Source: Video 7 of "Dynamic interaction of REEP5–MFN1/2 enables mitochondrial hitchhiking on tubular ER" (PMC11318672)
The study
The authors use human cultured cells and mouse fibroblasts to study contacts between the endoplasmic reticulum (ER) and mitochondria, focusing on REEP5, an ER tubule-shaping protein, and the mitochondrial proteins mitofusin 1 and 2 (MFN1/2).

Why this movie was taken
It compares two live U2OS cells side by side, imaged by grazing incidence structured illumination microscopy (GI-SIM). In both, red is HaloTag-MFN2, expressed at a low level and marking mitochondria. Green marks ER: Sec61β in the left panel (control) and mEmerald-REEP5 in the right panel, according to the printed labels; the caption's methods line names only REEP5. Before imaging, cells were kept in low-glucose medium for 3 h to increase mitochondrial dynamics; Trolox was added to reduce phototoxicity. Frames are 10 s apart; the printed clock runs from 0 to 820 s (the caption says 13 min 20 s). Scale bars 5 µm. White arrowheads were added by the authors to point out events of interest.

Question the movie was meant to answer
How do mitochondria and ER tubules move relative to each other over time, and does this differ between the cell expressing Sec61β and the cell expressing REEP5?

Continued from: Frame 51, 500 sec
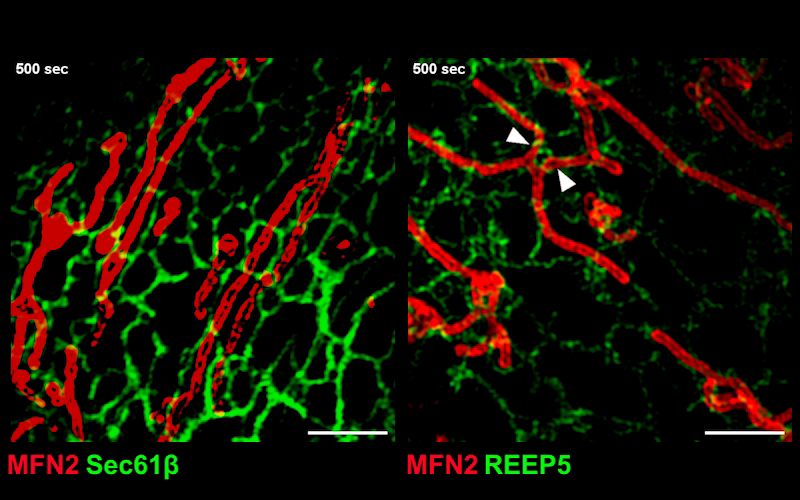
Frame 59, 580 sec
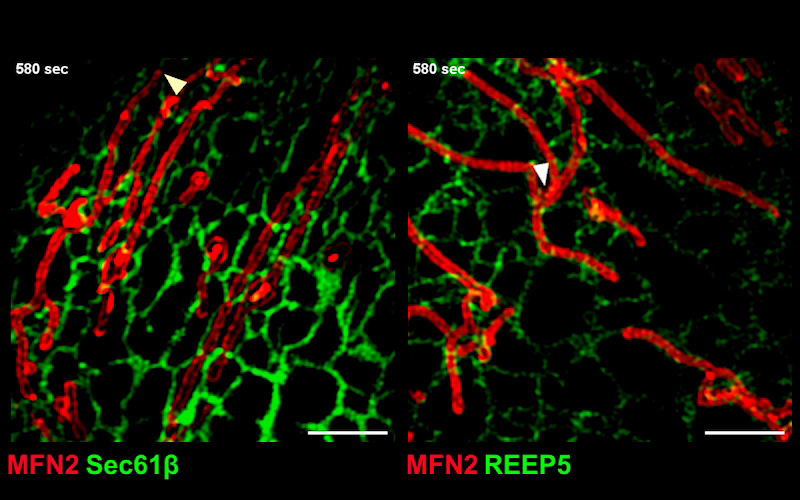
In the REEP5 cell, the two REEP5-marked points come within 2 µm by 510 s, and the mitochondrial network appears to rewire there. By 550 s the upper branch no longer meets the left arm but converges with the link above at the Y, and by 580 s the two form a V whose apex lies about 2 µm down the lower arm (arrowhead). Fusion followed by junction sliding fits, though crossing or overlapping membranes could look the same. REEP5 arcs over the V's apex at 560 s, so ER-linked pulling remains plausible, but no REEP5 focus stays with the apex at 570 and 580 s. Farther left, the cluster pushes out a process of at least 6 µm by 530 s, then partly withdraws it.

In the Sec61β cell, a mitochondrial tip (arrowhead) withdraws about 1 µm at 550 s, then advances about 4 µm by 580 s, probably motor-driven. A parallel mitochondrion's lower end, which had reached the Sec61β tubules, withdraws about 2.5 µm after 540 s. Higher up, that mitochondrion shows a gap at its bulge at 570 s where Sec61β tubules cross, but the pieces lie nearly end to end again by 580 s, so fission is not established.

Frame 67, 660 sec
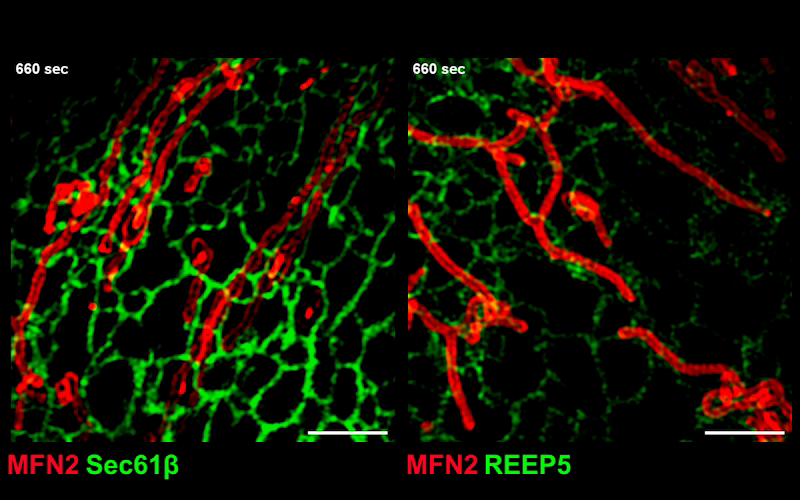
In the REEP5 cell, the link slides further down the lower arm and encloses a small mitochondrial loop. Its lower junction moves nearly 4 µm by 610 s, mostly from 590 s, where REEP5 is concentrated at the leading bend (arrowhead). This is better evidence of ER accompanying a moving junction, though ER could be pulling or following. Meanwhile the upper branch, which converged with the link until 590 s, joins the left arm from 600 s, so its contact with the link was a transient junction or an overlap. The link and the arm's stem touch or cross until 640 s; by 650 s they swing apart around an opening of about 8 µm², and the lower junction slides back about 2 µm, as membrane tension might cause. As this happens, the upper branch shortens and a stub on the link grows toward it, until by 650 to 660 s a REEP5-overlapped bridge runs between the left arm and the link, closing the loop at its top. Fusion of two tips would explain the bridge, but touching would look similar.

In the Sec61β cell, the arrowed tip advances out of view, while a parallel mitochondrion withdraws its lower end about 2 to 3 µm by 630 s. Nearby ER polygons repeatedly merge and subdivide without following it.

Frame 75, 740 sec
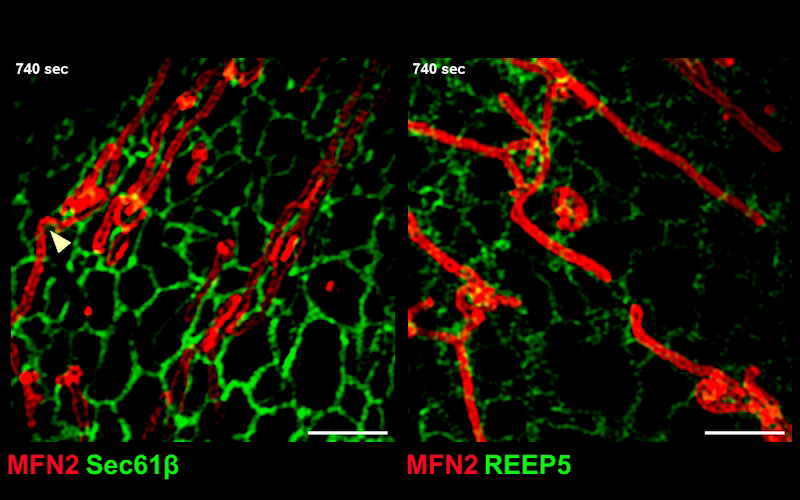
In the REEP5 cell, the wide mitochondrial loop narrows as its lower junction returns about 2 µm toward the Y. Its opening stays at 8 to 10 µm² until 710 s, then falls to about 5 µm² at 720 s and to a slit of roughly 2 µm² at 740 s, leaving a sharp bend in the stem below. Membrane tension shortening the link and stem probably drives this. REEP5 overlaps the upper junctions, but I see no tubule drawing them together. A branch of about 3.5 µm grows where the bridge meets the link, near the site of the former upper branch. Below, the lower arm's end meets the upturned tip of its neighbour at 710 s, their outlines continuous, and is about 3 µm away again by 720 s, so this was brief touching or a very short-lived fusion. The short rod beside the loop curls into a compact ring overlapping REEP5.

In the Sec61β cell, the long left mitochondrion (arrowhead) kinks sharply from 700 s, its apex shifting sideways, so such localized pulls also occur here. No Sec61β tubule clearly leads the apex. A dense ER patch opens into broad polygons by 730 s around a small MFN2-positive body that barely moves, again independent remodeling.

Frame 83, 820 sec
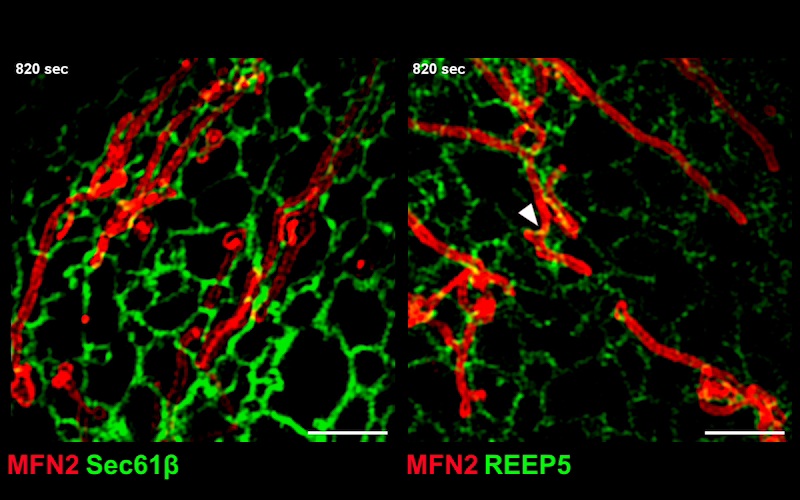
In the REEP5 cell, the mitochondrial arm repeatedly comes apart and realigns at its bend. At 750 to 760 s the bend breaks into two short spurs, as if two ends were offset, yet by 770 to 780 s the arm is one smooth curve. A spur returns at the arrowhead by 790 s, and by 820 s a piece of 4 to 5 µm lies offset from the stem there, with REEP5 overlapping the site. ER-marked fission fits, since in other cells fission and fusion recur at ER-associated nodes [PMC9725753], but two touching ends sliding past each other could look the same. Above it, the loop reopens slightly at 760 s, then shrinks to a small ring by 810 to 820 s as the junctions draw together, while the compact ring uncurls into a rod beside the stem, overlapping REEP5.

In the Sec61β cell, the kinked mitochondrion straightens into a smooth arc by 780 s, so its pull was also temporary. A parallel mitochondrion arches against its neighbour until 780 s, then comes away as a hook. Sec61β tubules flank these mitochondria, while other polygons rearrange without them.

Overall, REEP5 overlapped mitochondrial branch points more than chance placement would give (about 44% against 34%) but not the rest of their length; one cell per marker cannot show that REEP5 causes the movements.

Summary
In these cells, mitochondria behave as elastic tubes, probably pulled along microtubules by motors, within an ER whose tubules continually slide, merge and divide. In the REEP5 cell, local pulling drew one mitochondrion into a sharp bend by 150 s. The bend became a branch that reached about 13 µm by 240–250 s and recoiled at 310–330 s. Three-way junctions persisted, slid and straightened under apparent tension. Two REEP5-marked points converged, mostly at 490–510 s, and a link slid nearly 4 µm down the lower arm at 580–610 s. From 650 s a new bridge closed a loop, which shrank to a small ring by 810–820 s, while the arm below parted and realigned at a bend that REEP5 overlapped at the end.

In the Sec61β cell, the parallel mitochondria largely kept their course while neighbouring ER polygons were rebuilt within 10–20 s. Other mitochondria there moved: a cluster unspooled into a rod at 260–290 s, a tip advanced at 550–580 s, and one mitochondrion kinked from 700 s and straightened by 780 s. In both cells, many contacts re-formed or came apart, so most apparent fusions and fissions remain inferences.

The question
The movie answers partly. Mitochondria were more mobile in the REEP5 cell: local regions containing them shifted by at least 0.25 µm in 10 s in 58% of comparisons, against 36% in the Sec61β cell. ER followed these shifts only weakly, by about 15% of the mitochondrial displacement in the REEP5 cell and 21% in the Sec61β cell, against none when the times were mismatched; whole-cell drift may account for part of this. Average co-movement was therefore not stronger with REEP5. What differed was position: REEP5 overlapped mitochondrial branch points in about 44% of their length (34% expected from nearby displaced ER) but the rest of the tubes no more than chance, whereas Sec61β overlapped even branch points less than expected. The best single cases of joint movement are the converging marked points (490–510 s) and the REEP5-rich leading bend (590–610 s). Even there, ER could be pulling, following or merely nearby, and no single tubule could be tracked with a fast tip. REEP5 signal also fell by about 60% and Sec61β by about a quarter, probably from bleaching, so faint late REEP5 tubules may be missed. Different mitochondrial layouts, different ER markers and one cell each confound the comparison; the movie cannot show that REEP5 causes coupling. The study's movie of one cell before and after REEP5 induction is a better-matched test of mitochondrial movement, but it shows no ER.

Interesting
1. In the REEP5 cell, bends became branch points (190, 200, 310 and 410 s), with REEP5 at the bend beforehand in the last two. Mitochondrial tubules in other cells also start mostly at ER contacts, pulled by KIF5B [PMC7478960]. Bending might concentrate pulling or ER attachment. The sequence is fairly clear, the cause uncertain. Image microtubules, kinesin and ER at 1 s or faster, then depolymerize microtubules or deplete REEP5.

2. The REEP5 cell's mitochondrial network appears to share tension: losing one branch's pull slackened its neighbours (310–340 s), then junctions spread toward 120° (350–370 s), and a later loop shrank from 8–10 µm² to under 1 µm² (700–820 s). I am moderately confident. Cut one branch by laser and measure recoil and junction angles; a matrix dye would test continuity.

3. In the Sec61β cell, a dense, perforated ER patch repeatedly opened into polygons and re-formed (150–200 s; opening again by 730 s). This could be rapid switching between tubule matrix and open network, or ER entering the imaged layer. The change is clear, its nature uncertain. Test with fast volumetric imaging and altered reticulon or atlastin levels.

